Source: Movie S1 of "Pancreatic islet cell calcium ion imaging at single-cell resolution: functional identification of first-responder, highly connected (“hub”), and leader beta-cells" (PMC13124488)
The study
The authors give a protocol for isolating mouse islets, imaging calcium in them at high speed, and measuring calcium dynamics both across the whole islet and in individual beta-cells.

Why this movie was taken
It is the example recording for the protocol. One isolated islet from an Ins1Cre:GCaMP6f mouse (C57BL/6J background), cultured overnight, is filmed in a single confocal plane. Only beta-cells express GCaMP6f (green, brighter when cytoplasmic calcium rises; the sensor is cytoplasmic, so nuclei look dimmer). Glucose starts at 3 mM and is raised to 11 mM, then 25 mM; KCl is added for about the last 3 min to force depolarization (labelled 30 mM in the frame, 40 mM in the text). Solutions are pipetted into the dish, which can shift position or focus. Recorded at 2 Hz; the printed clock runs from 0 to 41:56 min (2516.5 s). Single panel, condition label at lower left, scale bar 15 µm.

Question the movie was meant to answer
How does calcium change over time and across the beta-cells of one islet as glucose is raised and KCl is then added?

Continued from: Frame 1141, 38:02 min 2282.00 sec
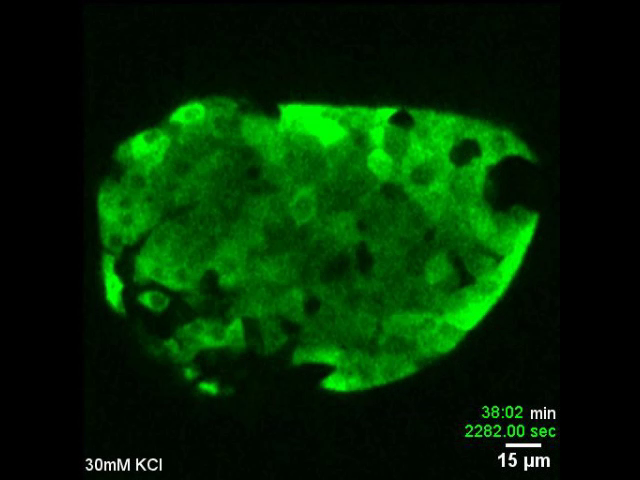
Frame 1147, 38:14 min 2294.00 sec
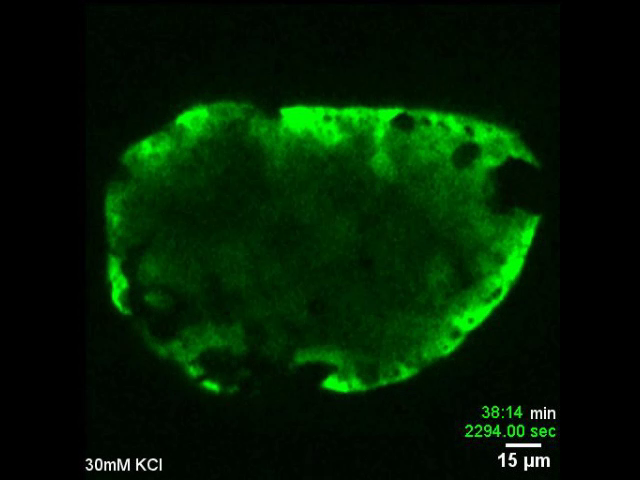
The beta-cells at the rim keep calcium high under KCl, as expected while the raised external potassium holds them depolarized and calcium channels open. The right rim peaks at 38:08, the upper edge stays close to display saturation, the left-margin cell stays bright, and signal narrows into a bright band along the right and lower rim.

The core darkens by nearly 60% within 12 s, but this is poor evidence that calcium falls there. Nuclear rings, clefts and small gaps lose definition along with the signal, so a plane shift or stronger light scattering probably explains most of it. The same sequence, core darkening with loss of pattern while the rim stays readable, followed the 25 mM glucose addition, so adding solution can cause it without KCl. Calcium-channel inactivation and pumping could still contribute.

The left margin moves inward by 2–3 µm while the right edge hardly moves, consistent with osmotic shrinkage if the added KCl made the medium hypertonic, or with tilt. Small dark spots appear in the right rim and upper edge, most clearly by 38:14. Similar spots appeared there after the 25 mM addition and were gone by the next clear views, so a changed section or shrunken cells can reveal them; vacuoles in strongly stimulated cells remain possible.

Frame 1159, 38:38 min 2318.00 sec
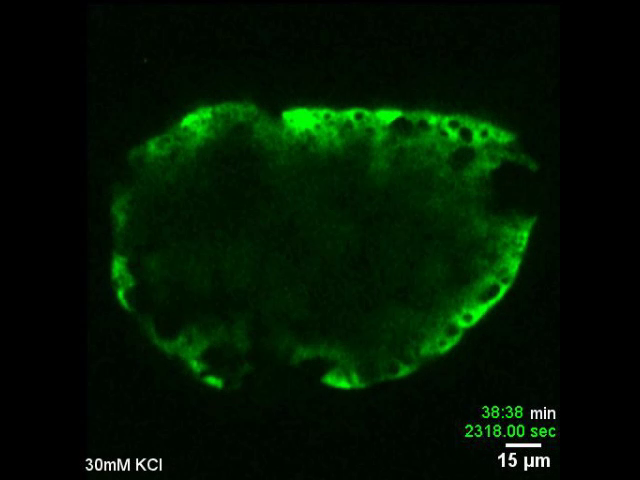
The rim beta-cells still hold calcium well above the surrounding darkness, as expected under KCl clamping, but the response is easing from its peak. The right rim's solid bright band dims gradually through 38:38 to somewhat below its burst level under 25 mM glucose, while the brightest upper-edge cells stay near display saturation. Calcium-dependent inactivation of calcium channels, with continued pumping, probably lowers calcium although the cells remain depolarized.

Dark, round, sharply bordered profiles are roughly twice as numerous along the right and upper edges as just before KCl. The smallest are only 2–5 µm across and lie closer together than whole beta-cells usually do, so not all can be nuclei. Small ones also appeared at this rim after the 25 mM glucose addition and disappeared later. They are therefore not specific to KCl or to lasting injury. Osmotic shrinkage opening spaces, a new section through the rim, or reversible vacuoles could each produce them.

The core fades further and loses detail while rim profiles sharpen, so light loss with depth or a tilted plane fits better than uniform defocus; its calcium cannot be judged. The left margin has now moved inward by 4–6 µm since KCl, again compatible with osmotic shrinkage or a changed section.

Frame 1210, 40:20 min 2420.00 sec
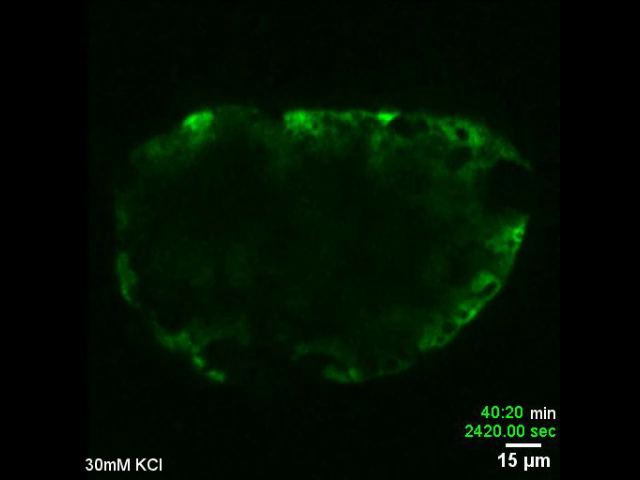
The rim beta-cells are coming down from their KCl peak in one slow, shared decline. Signal falls steadily from 38:38 to 40:20 along the upper edge, right rim and left side, with no trough and recovery like those at 25 mM glucose. That fits raised potassium abolishing bursting: the membrane probably stays depolarized, while calcium channels inactivate and pumps lower calcium to a smaller steady level. Bleaching alone is unlikely, because no comparable fall occurred during the longer glucose phases, but a changing plane or sensor lost from stressed cells could contribute.

The decline is uneven. A small wedge-shaped upper-edge cell and an upper-left cell stay brightest, perhaps with slower calcium clearance or simply more sensor. Several dark round profiles persist for over a minute, so they are stable structures, though many smaller ones blur by 40:20.

Both sides and the lower margin move inward by about 2–3 µm, so shrinkage or a smaller section now fits better than tilt alone. The core remains unreadable.

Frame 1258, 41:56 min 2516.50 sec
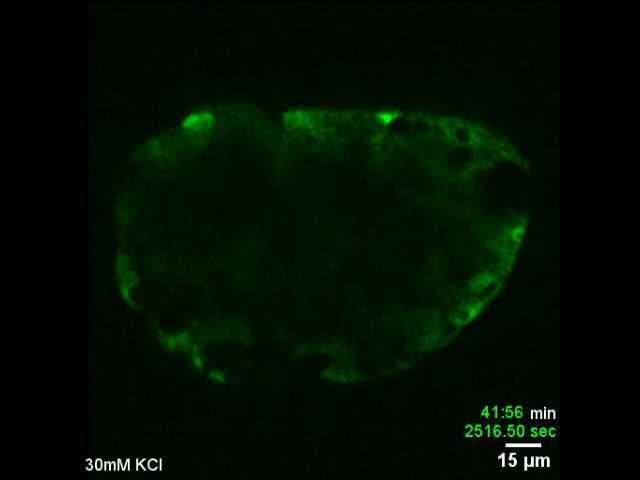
The rim beta-cells are settling toward a low calcium plateau under KCl. Signal along the upper edge and right rim keeps falling, but more slowly than before 40:20, and no burst or shared trough appears. This fits a membrane held depolarized, with the small calcium entry left after channel inactivation nearly matched by pumping. Slow sensor loss or bleaching could contribute.

The decline stays uneven. The lower end of the right rim fades most and loses its ring detail, so part of its fall is probably focal. The wedge-shaped upper-edge cell stays the brightest, but it also dims by about a fifth once it leaves display saturation, so its apparent persistence before then was partly a ceiling effect. It probably holds more sensor or clears calcium more slowly.

The islet outline hardly moves now, so the earlier inward shift had largely finished, as a completed osmotic adjustment would. The larger dark profiles persist, and a left-margin cell shows a clearer crescent around one. Vacuole or nucleus remains unresolved. The dark core gives no reading of its late KCl response. Only its first seconds under KCl, before the pattern was lost, can serve as a rough upper reference for its glucose responses.

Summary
Beta-cells turn glucose metabolism into calcium signals: KATP channels close, the membrane depolarizes, calcium channels open, and gap junctions link neighbours. At 3 mM glucose most cells were quiet, while a few fired alone (00:00–03:12). Under 11 mM, calcium rose first at the lower and left edges (03:30–03:36), then at the upper and right rim (03:48–03:54), with the core rising more slowly (half-rise 04:30–04:42). The right then held a plateau for over ten minutes, while the left half cycled at about one-minute intervals until 10:24 and irregularly after that. A slow silencing spread from the left at 13:31–14:07, and a nearly islet-wide trough followed at 17:25. The 25 mM addition shifted or shrank the islet. Its right side and core then burst together every 36–60 s (19:31–23:25), with a last trough at 24:37. After a four-minute burst, islet-wide troughs came at intervals shortening from 102 to about 50 s (28:49–37:26). KCl raised calcium everywhere in the plane at 38:02, including silent left cells. The rim then declined to a low plateau by 41:56, while the core became unreadable.

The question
The movie answers most of it. Calcium is low at 3 mM apart from a few firing cells, and rises unevenly over about a minute at 11 mM. At 11 mM the right is sustained and the left oscillates. At 25 mM the main change is one of pattern: the whole right side switches from plateau to shared bursts, and by 28:49 most of the left has joined. Mean signal at 25 mM is not higher than at 11 mM. Frequency also rises in other islets of this mouse line [PMC13456486], although their overall response increased too. KCl gives a clear maximum at 38:02, then decay without bursts. Left out of reach are calcium in the core and left after each addition, where the plane changes, and exact wave speed. The lower edge tends to lead by a few seconds, but six-second sampling cannot trace each wave. One islet cannot separate the effect of 25 mM glucose from time or from the disturbance of pipetting.

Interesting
1. Burst endings at 11 mM cross the islet slowly, about 3 µm/s at 13:49–14:07, whereas the restart at 17:31 is nearly simultaneous. Gap-junction waves in islets are reported at 20–200 µm/s [PMC3554663]. Sequential burst termination by each group's own potassium currents could explain the slow front. Confidence is moderate for the speed, low for the cause. Test with faster voltage and calcium imaging, and with partial connexin-36 block.

2. One lower-right edge cell, bright at 3 mM, flares alone at 11 mM (05:54, 07:00, 08:42, 13:00, 17:31). At 25 mM it falls with most shared troughs and overshoots after them. It may have weak coupling that stronger drive overcomes, plus extra calcium entry or store release. Confidence is high that it is one cell, low on mechanism. Test with photobleach-based coupling measurements, an ER calcium sensor, and calcium-channel or SERCA block.

3. After both 25 mM glucose (18:01) and KCl (38:02) the core darkens, the left margin moves inward by about 5–7 µm and small dark profiles appear in the rim. After glucose these changes largely reversed. A hypertonic bolus shrinking the islet, or tilt from pipetting, is likelier than KCl-specific injury, and shrinkage might also have shortened the first 25 mM bursts. Confidence is moderate for a shared physical cause, low for its effect on bursting. Test with iso-osmotic solutions, a mannitol control, perfusion instead of pipetting, and z-stacks with membrane and nuclear dyes.

